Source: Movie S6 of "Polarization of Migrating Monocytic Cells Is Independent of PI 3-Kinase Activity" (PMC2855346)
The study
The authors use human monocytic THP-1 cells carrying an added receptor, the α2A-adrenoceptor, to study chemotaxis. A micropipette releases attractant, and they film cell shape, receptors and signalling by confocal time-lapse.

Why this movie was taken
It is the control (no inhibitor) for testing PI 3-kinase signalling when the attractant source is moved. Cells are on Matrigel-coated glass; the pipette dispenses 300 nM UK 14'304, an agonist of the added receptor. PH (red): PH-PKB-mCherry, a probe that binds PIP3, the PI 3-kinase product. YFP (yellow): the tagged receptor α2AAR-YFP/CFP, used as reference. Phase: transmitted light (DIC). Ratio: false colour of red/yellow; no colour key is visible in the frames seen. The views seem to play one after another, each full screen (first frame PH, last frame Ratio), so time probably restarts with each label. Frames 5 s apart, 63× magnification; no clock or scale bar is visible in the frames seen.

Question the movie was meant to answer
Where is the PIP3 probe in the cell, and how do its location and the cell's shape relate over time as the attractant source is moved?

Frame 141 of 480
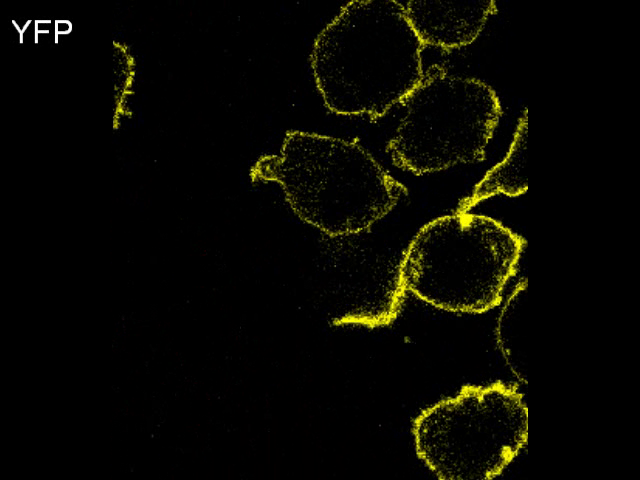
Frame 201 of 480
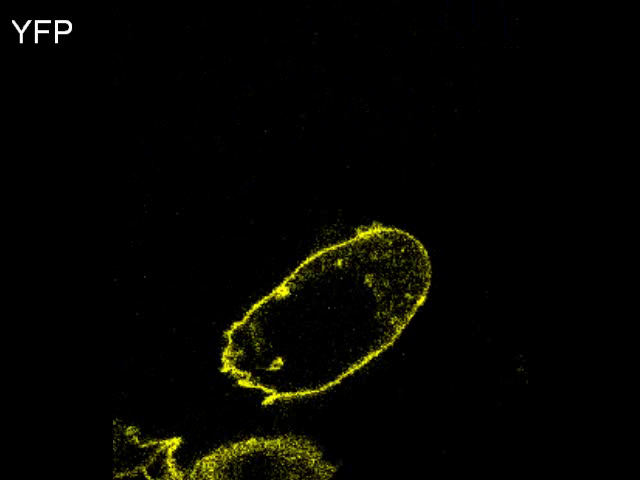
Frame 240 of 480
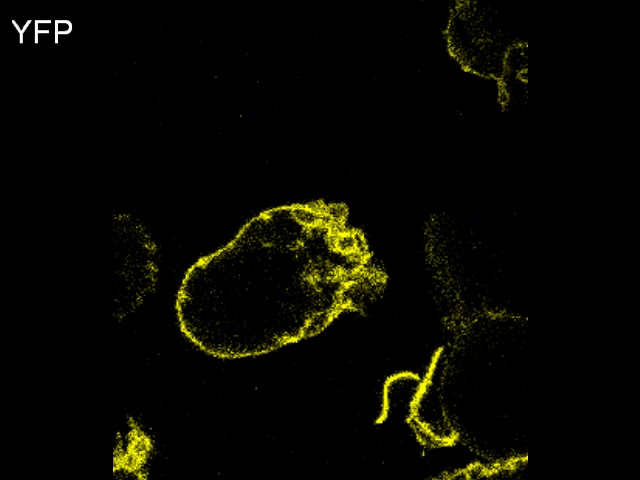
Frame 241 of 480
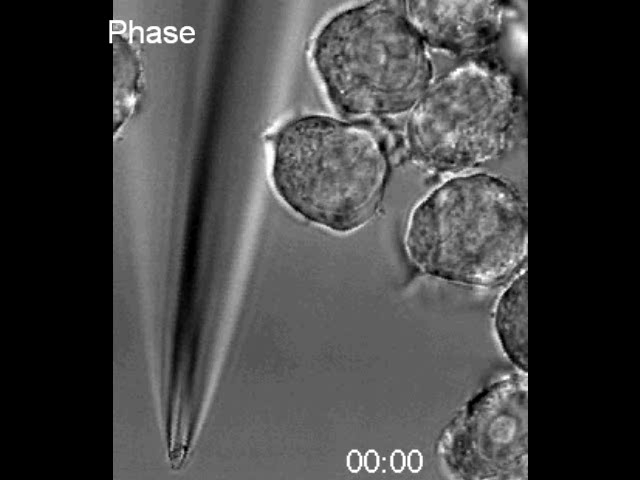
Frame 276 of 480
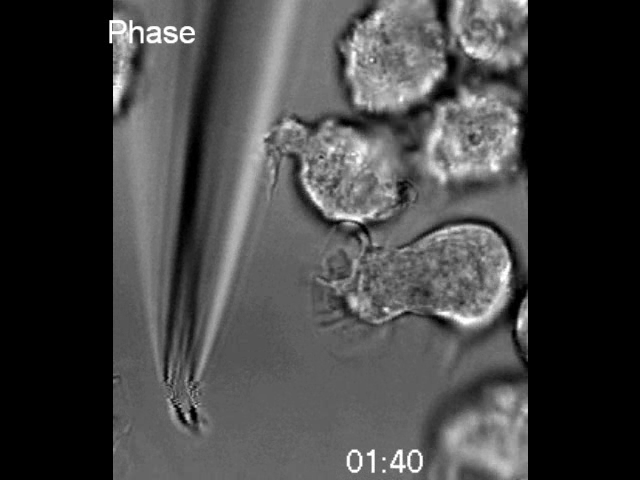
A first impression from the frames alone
The new front may arise at a membrane site already marked by an early neighbour contact. Seen: in frame 141 a process from a cell at the field edge touches the lower cell away from its first front, and a bright receptor spot lies at the contact. A similar receptor-rich spot is in ratio frame 370. A bright rear-shoulder spot is present in frame 165, with a matching probe spot in PH frame 42. A small bump sits at a similar place along the cell in frame 192, before the pipette leaves, and the new front's ruffle grows there by frame 219. Inference: this could be one persistent patch (adhesion remnant, cortical landmark or stored membrane) that biases where the new front forms, so the relocated gradient would select a prepared site. Continuity between these sightings was not tracked frame by frame.

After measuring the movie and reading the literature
Bright surface spot near a new cell front
In one crawling immune cell, a bright spot was already on its shoulder before a neighbour's arm touched it, and when the attractant source was moved the new front appeared close to that place, but one event cannot show that the spot, or the touch, decided where the front formed.

What is missing comes first. The idea that a neighbour's touch marks where a THP-1 cell later builds its new front needs many reversals, with and without earlier contact, and an unbroken track of the mark. This movie has one reversing cell, and the only other reversal I could score, in one wortmannin-treated cell, went the other way: its front formed opposite its receptor-rich ring. In S2 to S5 nothing could be scored.

The early spot is real. From frames 128 to 141, and again at 155 and 160 to 168, it is exceptional: in the eight frames sampled, none of 200 random membrane points matched it. It also carries probe signal, so it may simply be extra membrane or volume.

Its later history is weaker. It disappears at 149 to 153, when focus changes, and from about 172 only a small bump is seen at the same place. Between 175 and 203 that bump stands out from random membrane in only 2 of 11 sampled frames, and other places on the rear half are bright as often. That one structure lasted from 0:15 to 4:00 is an inference, about 60% likely.

The named contact did not make the spot. The arm arrives at 141-142, after the spot is bright. An older contact with another neighbour is possible but was not seen to leave a mark.

The new front appears close to the spot. A ruffle rises from about 3:50, by eye some 40 pixels toward the old front, with a measured dark gap to the spot in frames 205 to 208 but not in 203. The cap over the spot widens in the same frames. The mask cuts this region, so I cannot say which came first. The two merge by 4:20 and the front then sweeps toward the pipette.

Cause is untested. The pipette is out of view from 03:45 to 04:00, just as the ruffle starts, and the upper neighbour is displaced past this shoulder in the same seconds. A changed attractant field fits best, at about 50%; touch or flow and a prepared site remain.

The paper reports reversal and says a front can form anywhere, including the uropod. Figure 8 skips the onset, and Figures 5 and 6 do not add to it. Related work on refractory rears and pseudopod memory differs. What remains new is a single coincidence of place, so I score it low.

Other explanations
1. Prepared site (the spot's membrane or cortex helps start the front): about 20%. For: ruffle and cap brighten within the same 5-10 s and merge. Against: about 40 px offset; other recurrent bright places on the rear half do not start a front first; a uniformly random rear site would fall within 30 deg of the spot about one time in three (arithmetic, not a measurement); the S7 cell is opposite, though drug-treated.
2. Fresh touch or flow from the upper neighbour: about 25%. For: its pointed tail ends near this shoulder in DIC 314-320 and it is displaced past at 03:50-03:55. Against: contact is not resolved in the images.
3. Other or mixed causes: about 5%.
On continuity: separate events or a moving patch about 40%. For: absent in 149-153, ordinary brightness in most of 175-203. Against: it returns close to the same place.
Scan artefact: frame 193/313 is torn by a stage shift, but the early spot and ruffle appear in YFP and PH and the ruffle in DIC; under 3%.

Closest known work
PMC2855346 (source, opened): the nearest. Same movie and reversal; left as new is only a pre-existing spot near one onset site. Its claim that any site can become front argues against a required site.
PMC8595366 (opened, passages): HL60 in channels, optogenetic stimulation of the rear; weakly polarised cells reverse, strong rears are refractory through myosin II. Same: rear state limits reversal. Differs: no spot or cell contact.
PMC7465517 (opened, passages): review of pseudopod place memory, mainly Dictyostelium. Differs: memory of earlier pseudopods.
PMC3127810 (abstract in search only): activated Ras patches track protrusion in Dictyostelium. Differs: signalling patches.
PMC10553818 (abstract in search only): HL-60 reorientation with optogenetic PI3K. Differs: no landmark.

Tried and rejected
First threshold segmentation merged neighbours and lost the cell; replaced by interior filling. That mask cuts into the rear cytoplasm in several frames; a convex-hull repair still does, so 40-70 deg outside signal is not used for timing and the question of whether cap or ruffle came first stays open. An automatic second-mark track drifted and was discarded. Frame 193 gave no mask. The red/yellow ratio at the spot was not used because YFP is clipped. A check ran out of memory. The 16 S5 frames in a check lie before the 'Monocytes' label except the last; the monocyte part was then viewed in a check and could not be scored.

